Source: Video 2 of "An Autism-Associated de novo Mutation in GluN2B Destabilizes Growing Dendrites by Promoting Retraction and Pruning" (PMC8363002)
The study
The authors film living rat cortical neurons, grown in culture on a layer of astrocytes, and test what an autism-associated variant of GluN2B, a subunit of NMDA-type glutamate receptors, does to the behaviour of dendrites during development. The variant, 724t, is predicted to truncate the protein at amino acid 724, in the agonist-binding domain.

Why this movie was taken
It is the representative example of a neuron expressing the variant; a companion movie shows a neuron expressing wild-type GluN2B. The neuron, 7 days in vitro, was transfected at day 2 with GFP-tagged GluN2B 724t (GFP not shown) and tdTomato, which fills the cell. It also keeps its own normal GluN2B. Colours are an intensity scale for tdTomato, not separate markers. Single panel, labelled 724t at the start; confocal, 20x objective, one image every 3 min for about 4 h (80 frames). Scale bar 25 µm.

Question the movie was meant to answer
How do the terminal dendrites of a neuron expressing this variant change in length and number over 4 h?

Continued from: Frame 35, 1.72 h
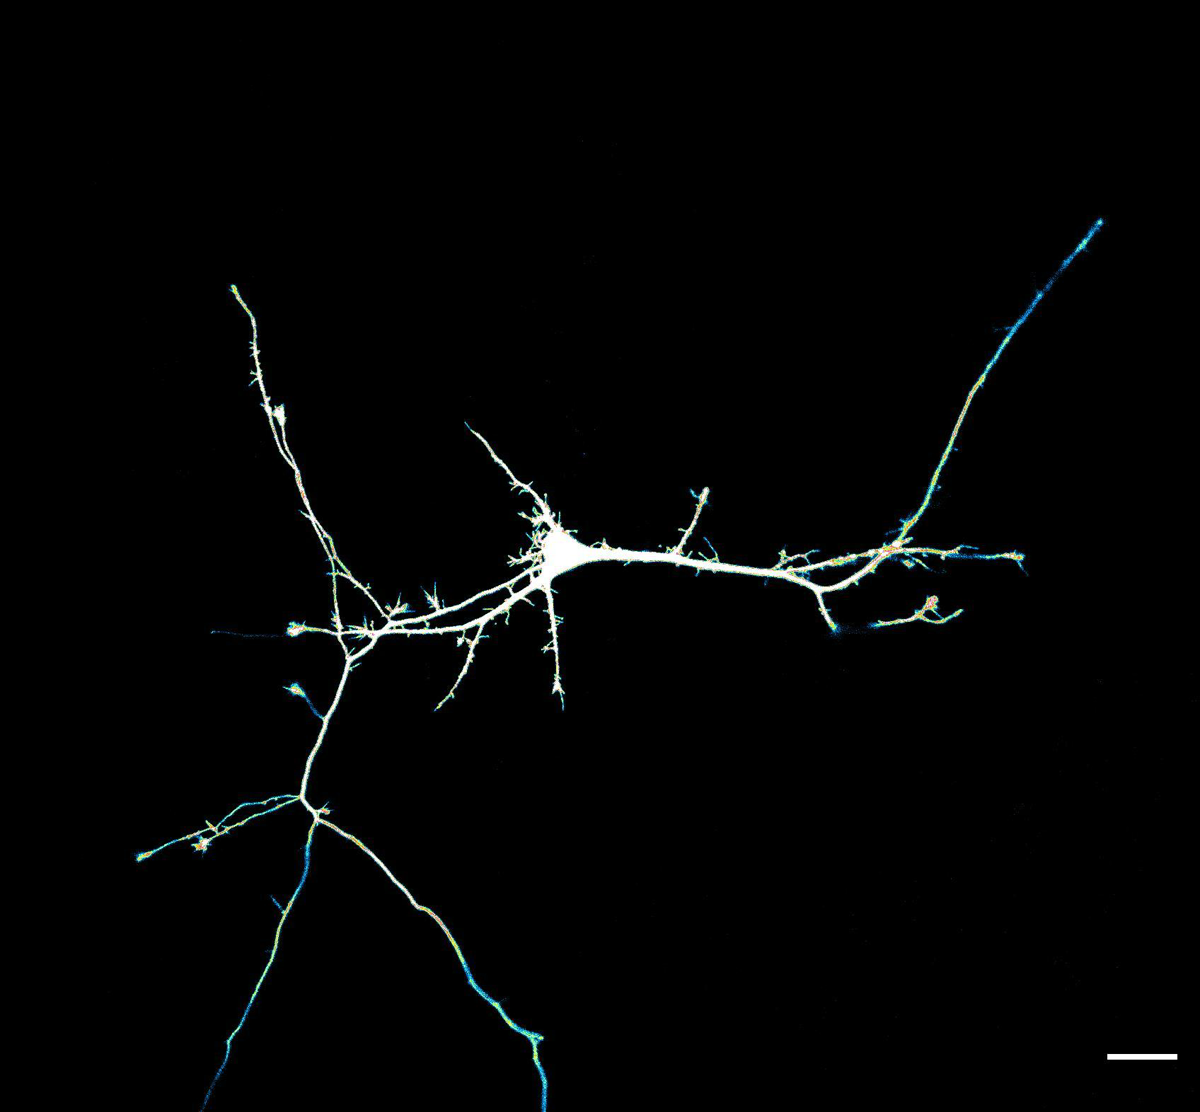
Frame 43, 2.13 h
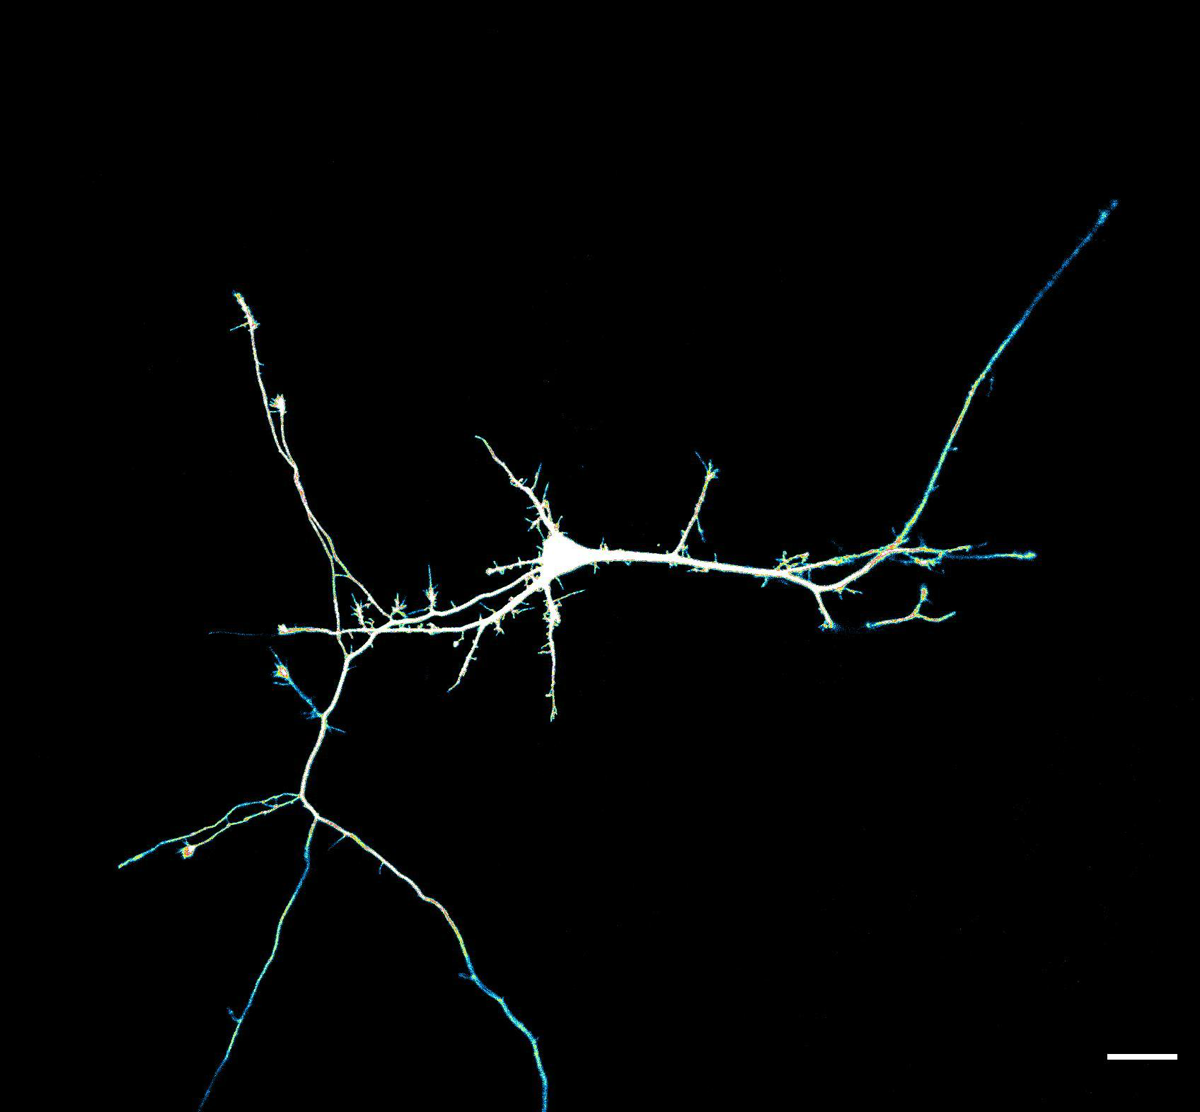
The arbor keeps a net outward bias, and the two new branches persist. Beside the lower shaft the growth cone advances about 6 µm, with fine filopodia reaching farther. Around 1.87–1.97 h its stalk fills and its base sprouts filopodia, probably as actin and cytoplasm move in, but the stalk dims again, so microtubule support remains uncertain. Across the soma the new arm of the fork reaches about 15 µm near 1.97 h, then gives back a few micrometres, while the older arm loses about 3 µm more. The soma also extends a short, knob-tipped process from its crowded flank.

The outermost tip across the soma and the leading tip of the lower arbor gain 7–9 µm, mostly late. The side branch across the soma adds 7–10 µm, and the bulb on its thread another 5 µm. The dendrite below the soma converts its growth cone into a slender tip reaching ground once held by filopodia, recovering part of its loss.

Two short dendrites near the soma withdraw 6–8 µm, one losing most of its recent gain. The long upward process instead nearly stops retracting as its tip thickens and sprouts filopodia, so retraction can pause and the tip re-arm.

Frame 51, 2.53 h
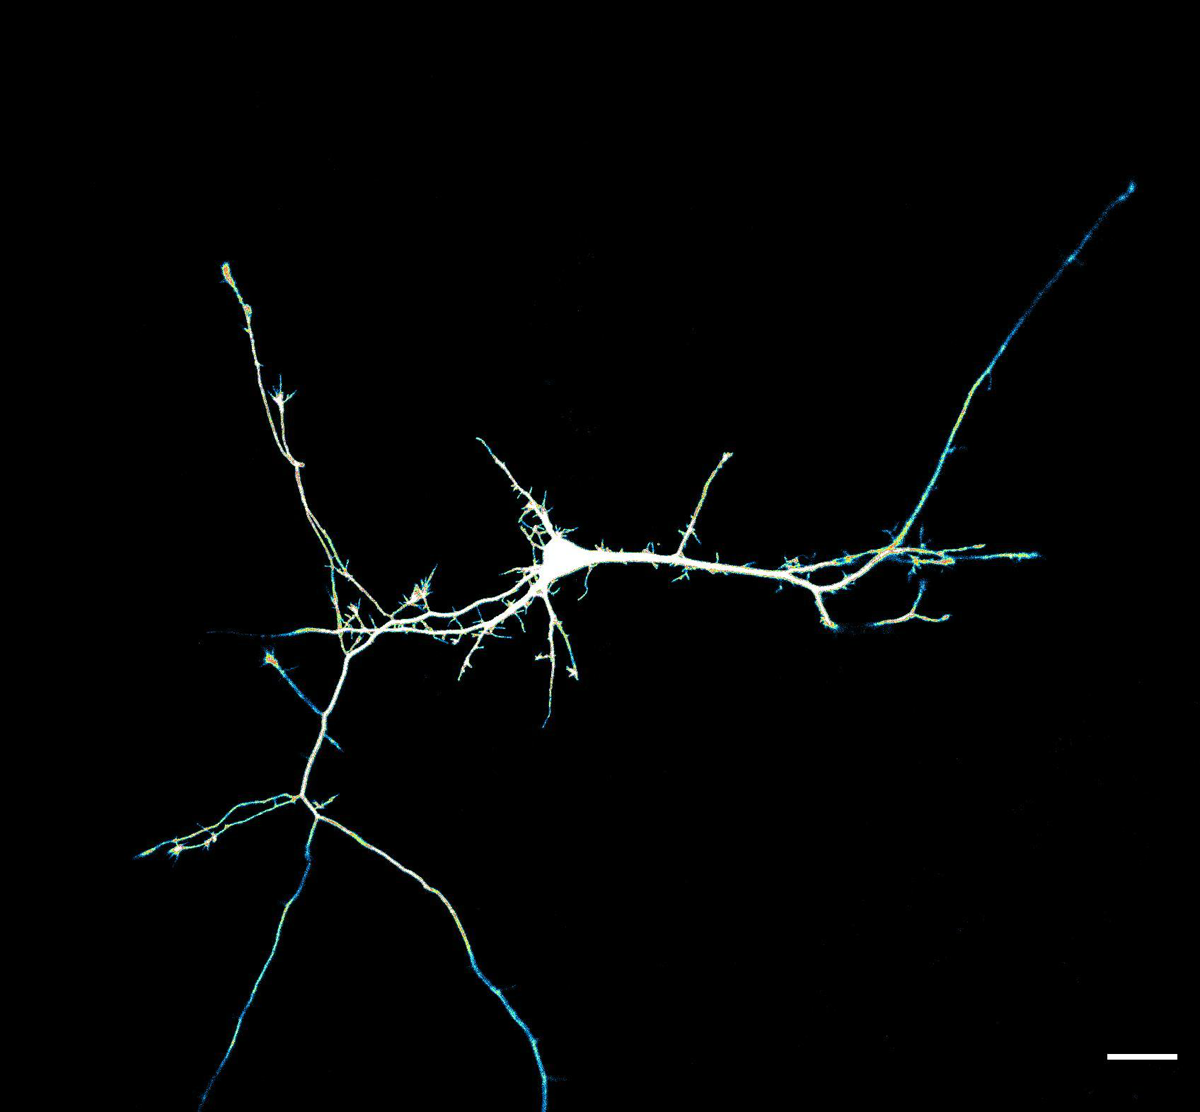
The neuron is adding another terminal dendrite and regrowing one that had retracted. On the dendrite below the soma, a swelling with filopodia moves outward along the shaft, separates as a growth cone by about 2.28 h, and advances a further 13 µm or so on its own process. A travelling actin wave could have seeded this branch, or a second tip could have left its neighbour's track. The older tip beside it stays long but thins to a thread, perhaps losing cytoplasm to its sibling.

The long upward process fulfils its re-arming, regaining about 11 µm and speeding up so that half of it comes in the last 9 min; retraction here was reversible. Across the soma the outermost tip gains about 9 µm and the side branch 5–9 µm, and the branch beside the lower shaft gains about 6 µm, still on a dim stalk.

Losses continue: the leading tip in the lower arbor withdraws about 8 µm, mostly early, while its follower advances. The bulb on its thread empties and its filled shaft recedes, so its outward gain was not secured.

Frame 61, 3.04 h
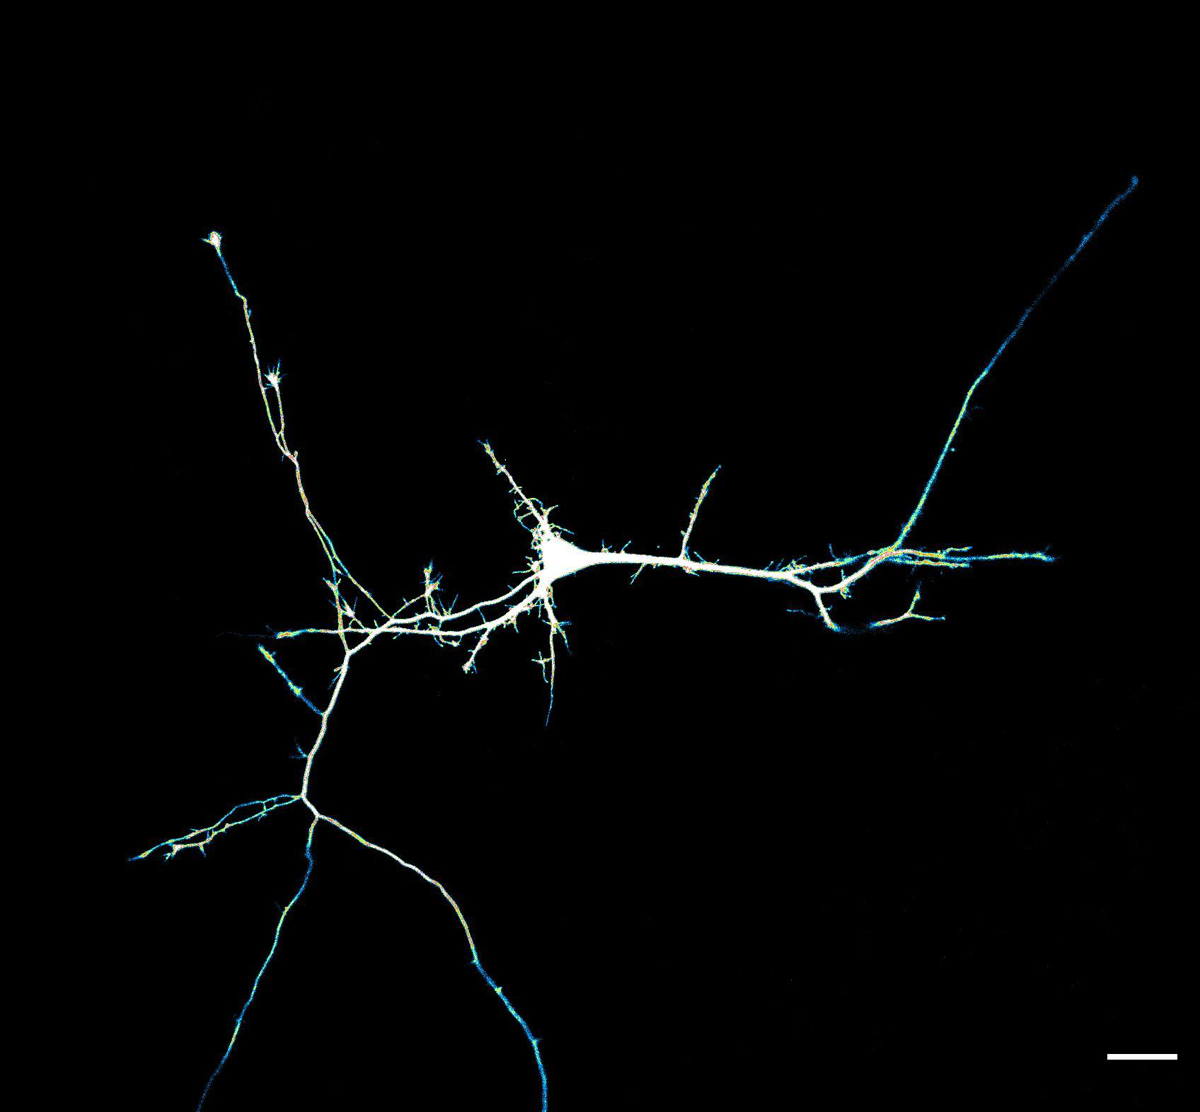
The neuron is still extending its arbor, but the losses again fall on recently gained length. The new process on the dendrite below the soma peaks near 2.63 h, then withdraws, ending about 9 µm shorter than at the start, while its older, thread-like sibling holds its length. The branch seeded there was therefore not consolidated, and half an hour of thinning has not yet shortened the sibling. The side branch across the soma loses its tip swelling and about 6 µm.

The long upward process gains roughly 11 µm as its growth cone fills and the shaft behind thins, probably because cytoplasm runs ahead with the cone; its follower adds about 6 µm. The bulb refills its thread by about 7 µm. In the left arbor, a filopodial cluster narrows into a stubby outgrowth, reaching some 8 µm farther.

Swellings appear along the thin stalk beside the lower shaft, perhaps successive actin waves supplying its tip, which gains only a few micrometres. The variant is compatible with initiation, but gains often remain reversible.

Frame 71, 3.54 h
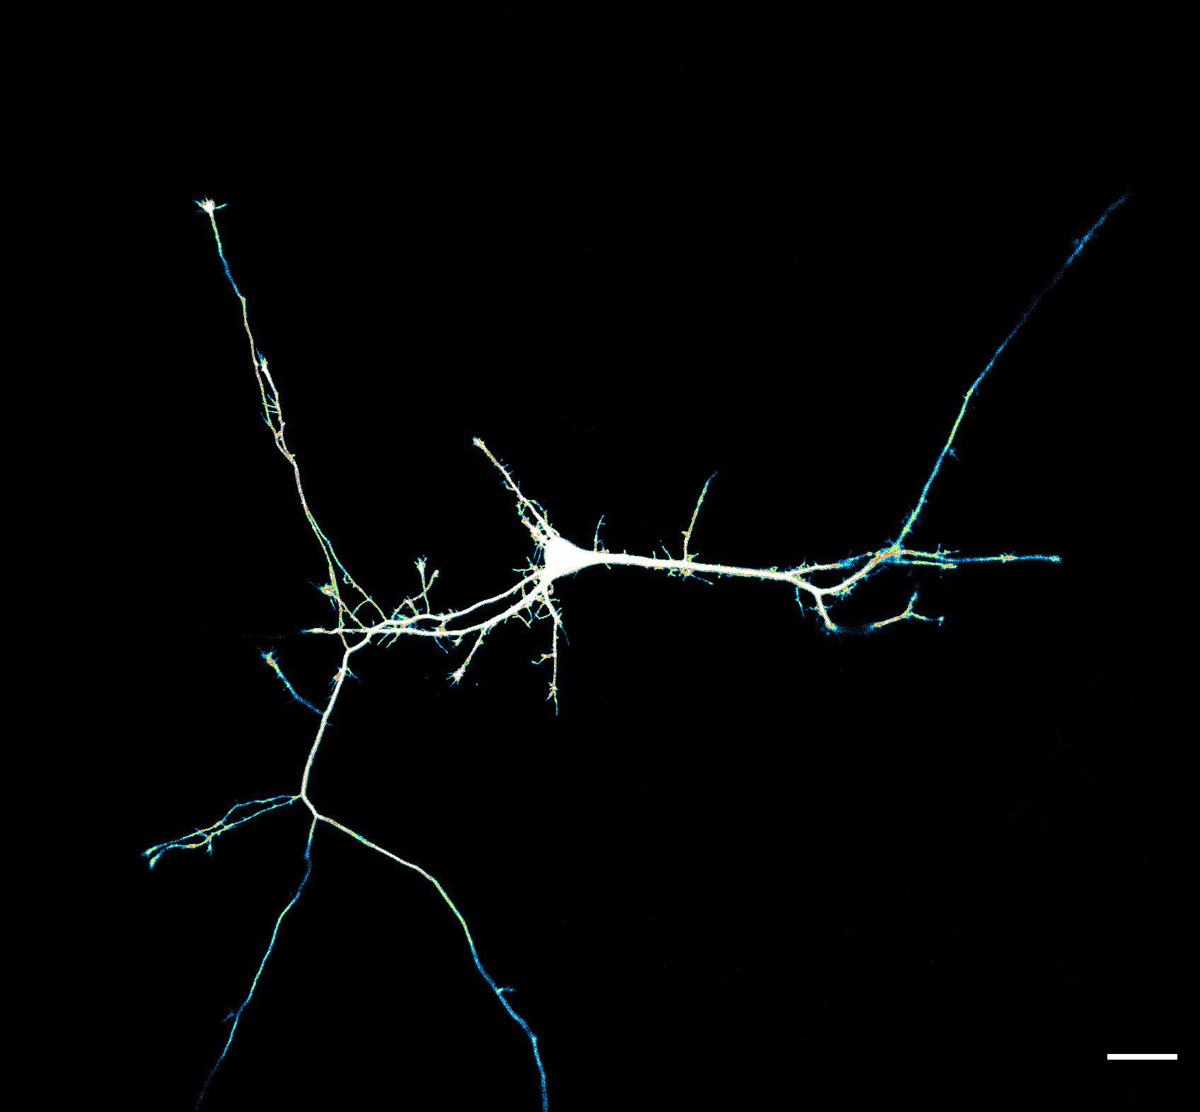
The neuron is still trading gains against losses, with its largest gain in the long upward process. That tip advances another 12 µm or so with its growth cone intact, and its follower gains about 7 µm while its cone slims and filopodia sprout along the shaft behind.

Beside the lower shaft, a filopodia-bearing swelling arises near the branch's base around 3.19 h and reaches its tip by 3.54 h, at roughly 1 µm/min. This supports actin-wave-like delivery, yet the tip ends slightly shorter, so arrival alone does not drive extension.

The thread-like dendrite below the soma loses about 11 µm by 3.29 h, then refills and recovers half or more; its thinning therefore did precede retraction, only with a delay. The bulb withdraws about 8 µm along its thread, again undoing its gain. In the lower arbor the leader shortens about 5 µm as its follower draws nearly level. The far outermost tip stops advancing and may recede, though it is near detection.

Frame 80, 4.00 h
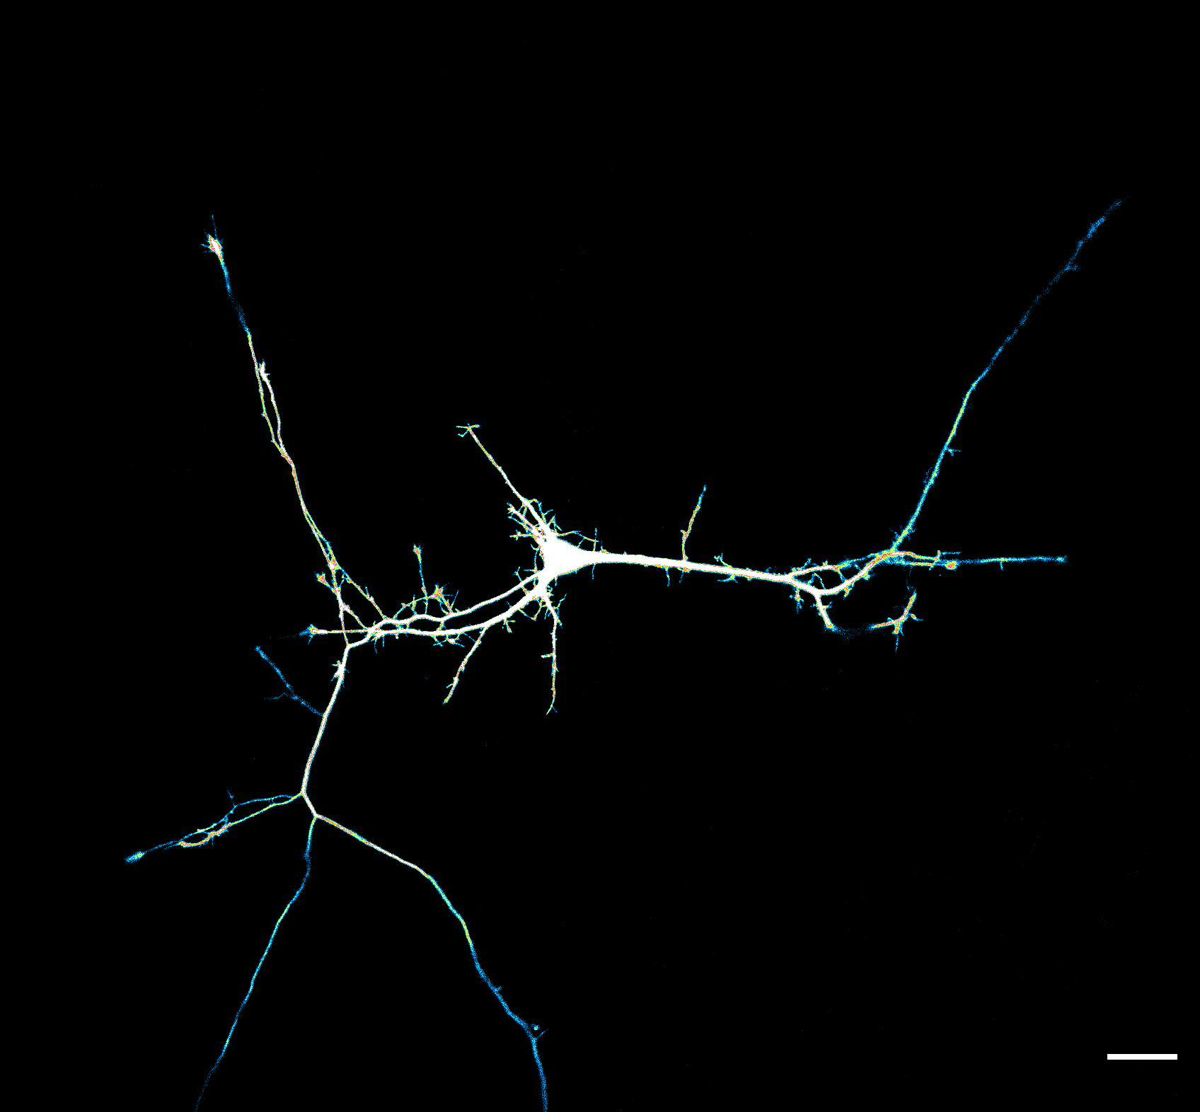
The neuron ends the recording still exchanging gains for losses, and the tip that had just grown fastest now gives ground. The long upward process holds its tip until about 3.75 h while the shaft behind dims. Its growth cone then narrows, and its swollen body slides back, ending about 14 µm short but with filopodia splayed again. Cytoplasm had run ahead of a poorly filled shaft, so the advance was probably not secured by microtubules; the re-formed cone suggests it could regrow.

In the lower arbor one of the two level tips gains about 6 µm while its neighbour withdraws about 11 µm, so tips sharing a track are regulated separately. Near the soma, the short dendrite opposite and another below the lower shafts gain 6–9 µm. Across the soma the side branch loses about 6 µm and the fork's older arm nearly 10 µm as filopodia sprout at the fork, but the horizontal far tip keeps its length. The branch beside the lower shaft gains a few micrometres but loses its cone and dims, so the delivered material was not retained.

With this variant, initiation and elongation persist; consolidation is often weak but can succeed. Whether that differs from wild type needs the companion movie and many cells.

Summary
The neuron reshapes its arbor by running each terminal dendrite as a semi-independent explorer. Actin-rich filopodia and growth cones presumably probe, and an advance lasts only if cytoplasm and, probably, microtubules secure it. Its soma and main shafts persist, so the variant is not visibly killing the cell over 4 h.

By 0.46 h a side branch had emerged on the thick dendrite across the soma. By 0.86 h several tips had advanced, while the dendrite below the soma had emptied its end, retracting soon after. By 1.72 h two more branches had grown from filopodial clusters, one beside the lower shaft and one that forked a short dendrite across the soma, whose older tip was already withdrawing. The side branch grew until about 2.5 h and the outermost tip until about 3.0 h, then both shortened; the horizontal far tip gained in nearly every interval and kept its length. The long upward process lost an early advance, regrew about 35 µm from 2.13 to 3.54 h and then gave back about 14 µm. Other tips repeatedly gained and lost ground.

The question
The movie partly answers it. Terminal dendrites change in opposite directions. Comparing 0.00 with 4.00 h, the two far tips gain roughly 40 µm each and the long upward process close to 20 µm. The leftward dendrite's visible shaft loses at least 30 µm (a faint thread remains), the dendrite below the soma about 20 µm, and the forked dendrite's older tip about 25 µm from its peak. Number rises modestly: the side branch (by 0.46 h), the lower-shaft branch (1.72 h) and a left-arbor outgrowth (3.04–4.00 h) end as terminals of about 25–35 µm, and the fork adds an arm of about 10 µm, while the branch below the soma and some shorter ones are lost. The traceable arbor probably ends larger, but retraction is frequent. Dim tips and processes leaving the field prevent a full count.

One cell cannot attribute retraction to the variant. The companion wild-type neuron, a day younger, also has one tip gaining at least 17 µm and another losing about 20 µm, so growth beside retraction is not peculiar to the variant. In other work, neurons expressing this truncation had shorter total arbors (PMC9873235), which this cell's net change neither shows nor contradicts.

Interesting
Filopodia-bearing swellings travel along shafts at about 1–3 µm/min, and one apparently seeded a branch below the soma (2.28 h). They may be actin waves, which move at 2–3 µm/min in cultured hippocampal neurites (PMC4805541); in fly dendrites slower actin blobs stall where branches then form (PMC6168249). I am moderately sure; sibling growth cones could look similar. Image F-actin and a membrane marker together, then inhibit Arp2/3.

Dendrites often thin before they shorten, as below the soma at 0.86 h, but the outermost tip lengthened while its shaft dimmed. Microtubule loss may separate thinning that leads to retraction from stretching. I am moderately sure of the sequence and unsure of the cause, since bleaching or focus may contribute. Image labelled microtubules with EB3 comets and test mild stabilisation.

One of the two long shafts leaving the lower arbor starts with a sharp kink that relaxes gradually from the beginning, its turn falling from about 50° to about 20° by 1.72 h, and is gone by about 3 h. The shaft does not straighten overall; it keeps a broad bend, and its parent branch point drifts a few micrometres. A released attachment to the astrocytes could do this, but simple tension should have straightened the whole shaft, so astrocyte movement or a shifted adhesion is as likely. I am fairly sure of the change, unsure of the cause. Label adhesions and astrocytes, sever the shaft by laser to measure recoil, or inhibit myosin II.

